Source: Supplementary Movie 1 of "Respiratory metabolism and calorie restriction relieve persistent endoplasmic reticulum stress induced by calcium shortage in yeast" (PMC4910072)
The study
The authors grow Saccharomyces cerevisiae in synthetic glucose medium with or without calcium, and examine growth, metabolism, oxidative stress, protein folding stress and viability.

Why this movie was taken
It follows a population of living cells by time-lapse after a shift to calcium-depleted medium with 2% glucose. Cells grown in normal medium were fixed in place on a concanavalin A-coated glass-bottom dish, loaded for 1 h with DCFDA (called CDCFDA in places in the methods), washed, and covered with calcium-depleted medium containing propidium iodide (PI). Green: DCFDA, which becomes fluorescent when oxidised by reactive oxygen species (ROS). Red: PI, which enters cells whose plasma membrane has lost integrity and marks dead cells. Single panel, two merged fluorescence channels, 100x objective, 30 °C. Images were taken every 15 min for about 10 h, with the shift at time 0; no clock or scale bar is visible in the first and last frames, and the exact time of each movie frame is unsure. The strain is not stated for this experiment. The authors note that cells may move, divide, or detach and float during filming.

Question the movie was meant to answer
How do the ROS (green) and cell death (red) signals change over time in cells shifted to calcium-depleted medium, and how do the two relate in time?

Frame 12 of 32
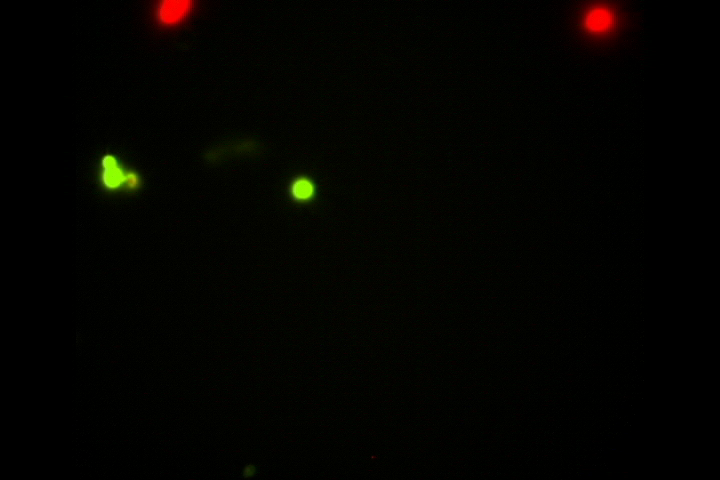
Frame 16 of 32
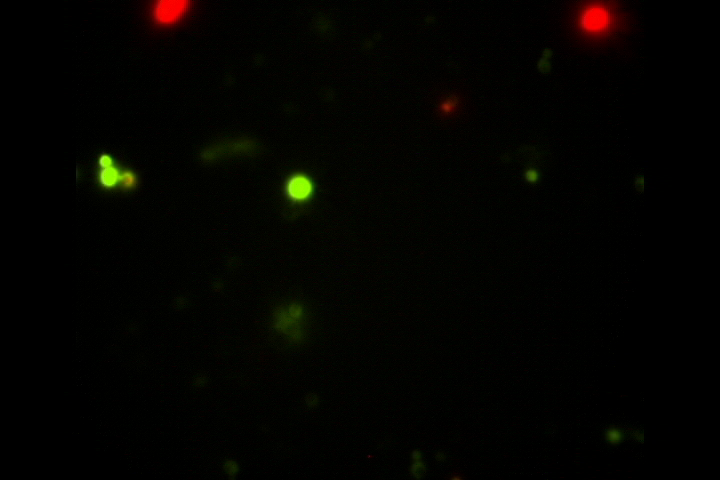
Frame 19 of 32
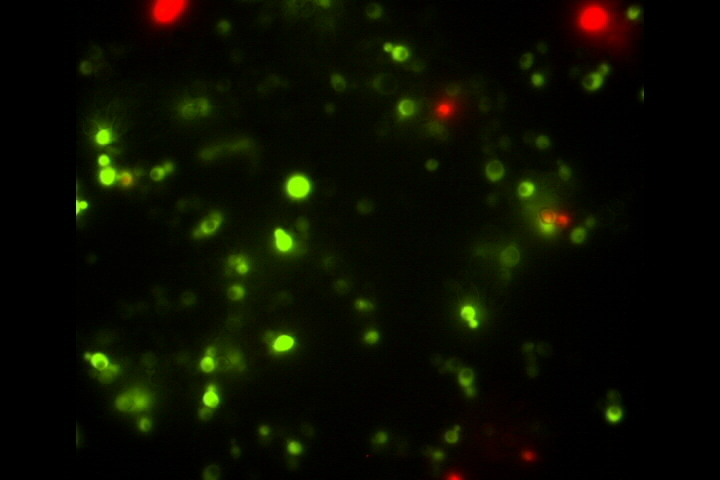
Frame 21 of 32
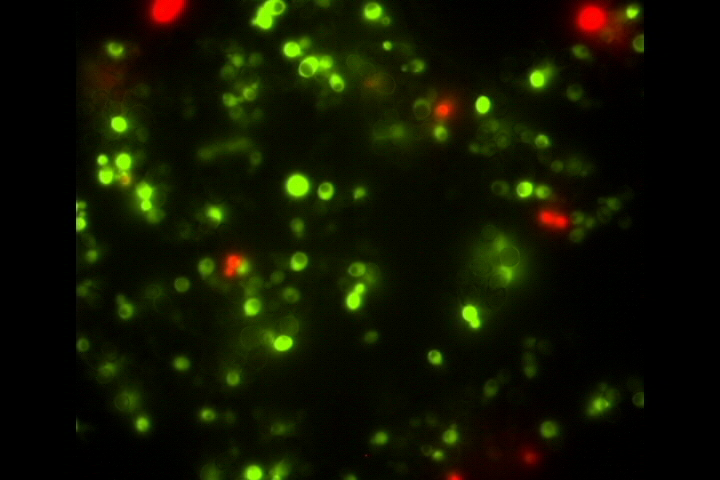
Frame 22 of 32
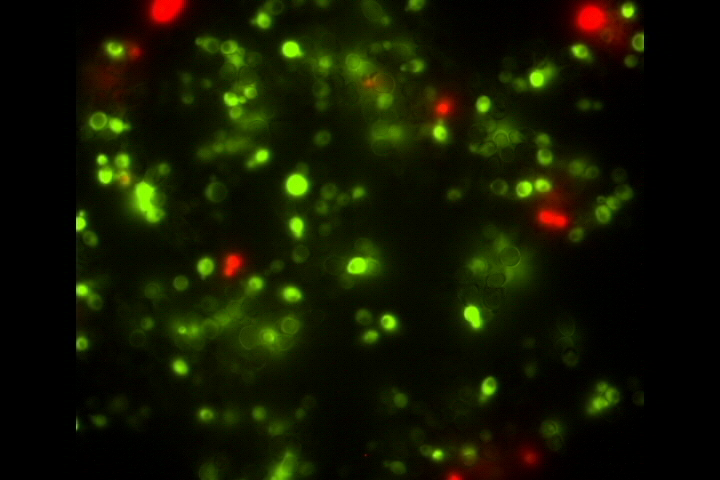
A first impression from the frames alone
All-or-none DCFDA filling erases the dark vacuole-like interior and leaves a long-lived, PI-negative cell. Seen: the first cell goes from a trace (frame 9) to a weak crescent around a darker interior (frame 10) to a uniform saturated disc (frame 11). Its saturated area grows for a few more frames, holds, then slowly shrinks, with no obvious PI to the end. The central cell later also becomes a uniform PI-negative disc. Many other cells instead keep dark vacuole-like interiors inside DCFDA rims. Inference: the abrupt event could be loss of vacuole integrity, releasing stored calcium and acid into the cytosol together with oxidation, rather than just more ROS. Self-amplifying or light-driven dye oxidation is another explanation for the switch-like rise. Saturation could also simply hide an intact vacuole.

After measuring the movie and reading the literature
Saturated dye signal cannot show vacuole loss
One calcium-starved yeast cell turns very bright with an oxidation dye within a frame or two and stays free of the death stain, but its signal is clipped in every later frame, so the movie cannot show that it lost its vacuole.

What cannot be tested comes first. The movie has no unclipped frames of the bright stage, no vacuole marker, no light-dose series and no plus-calcium control. It therefore cannot show that a vacuole was lost, or that it was kept.

The movie follows calcium-starved yeast loaded with an oxidation dye. The reader picked a cell that seemed to switch from a crescent around a dark vacuole to a filled, PI-negative disc. The rise is real: invisible in frame 8, a trace in 9, a crescent in 10, clipped in 11. Its halo rises about 20-fold in one frame and later falls more than three-fold. Modelled radius barely changes, so the disc grows and shrinks mostly by blooming and fading. Neither it nor cell 2 gains red above local background. Switch-like behaviour holds for one of the two named cells; cell 2 rises over about four frames.

The erased interior is the weak part. Cell 1 is clipped in all 22 frames from 11 on. I scaled and clipped 11 dim frames from nine cells. At cell 1's peak level, notches were essentially hidden in 10 of 11; at its late level, 8 of 11 still showed an indentation. Of eight disc-type objects followed, two show a notch after the disc stage and one is uncertain. So a disc does not by itself mean a lost vacuole, though I show this in only two cells.

Some measurements go the other way. In frames 30-32 cell 1 is round, while its frame-10 crescent scaled to similar size would be lopsided. That lopsidedness has probably really gone. The cell at (111,48) is filled at 71 clipped pixels though notched at 81, so brightness is not the only factor. The trio cell's notch could be new. A moved, shrunken or fragmented vacuole thus stays possible (about one in three); the paper shows diffuse vacuolar stain in most calcium-starved cells, including viable ones. Sudden acid release is unlikely, since acid suppresses DCF fluorescence (inference). Light-assisted oxidation is untested.

The paper already reports, counts and shows ROS-positive, PI-negative cells, and separately shows disrupted vacuoles. No paper found joins the two in time. PI-negative does not prove alive (established knowledge). Conclusion: one real steep dye rise, in a known class of cell, with a vacuole claim resting on clipped pixels.

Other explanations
1. Real redistribution: the large vacuole moves out of plane, shrinks or fragments, or the f10 crescent was an early or defocused view: about 0.33. For: late roundness of cell 1; diffuse FM4-64/CDCFDA in most calcium-starved cells, including Sytox-negative ones. Against: no vacuole marker; all key frames clipped.
2. Abrupt vacuole rupture releasing calcium and acid: about 0.04. For: only coincidence in time. Against: DCF is strongly suppressed at acidic pH, so acid spill should dim it (inference); no PI for 21 further frames; vma1, pep3 and pep4 mutants show broadly similar ROS and death.
3. Light-driven or self-amplifying dye oxidation steepening the rise (can coexist): about 0.2, untested. For: repeated illumination of loaded dye. Against as sole cause: cell 1 fires at f9-11, most cells from f17-21 under the same light; separately sampled DCFDA and DHE series rise over 180-360 min, and NAC lowers the DHE rise.
4. Arrival or refocus of the cell: about 0.03. For: centre shifts about 2 px f10-f11 while the reference shifts 0.2. Against: faint in-place precursors in f9-10.

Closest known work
Nearest: PMC4910072 (opened), same experiment. Same: ROS-positive, PI-negative cells, including single-cell series, and diffuse vacuoles. Differs: it does not link the two in time in one cell. What is left as new is only that untested link.
PMC9329753 (opened, passages): DCF strongly suppressed at acidic pH; a hepatocyte and cell-free probe study.
PMC8836000 (opened, passages): single-yeast ROS (DHE) and membrane permeabilisation (SYTOX), nearly simultaneous under a defensin; no long ROS-positive intact phase.
PMC8623074 (opened, passages): yeast vacuole membrane permeabilisation in cell death, no increased H2DCFDA signal; different trigger.
Eight searches found no paper on an all-or-none DCFDA burst with vacuole loss in calcium-starved yeast; a limited search.

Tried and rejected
An enclosed-hole detector on 993 detections returned zero, and its replacement ring-dip test missed visible crescents; both failed their positive control and were not used. Red as an unclipped copy of green failed, being a fixed 0.56 of clipped green. Contour-centre shift and edge width by angle in cell 1 gave small, inconsistent differences, and some masks jumped to background. Predicting each bright frame from a scaled dim frame of the same cell gave rms 11.7-23.7, too mixed to separate masking from real change. Disc-model amplitudes depend on the assumed blur.

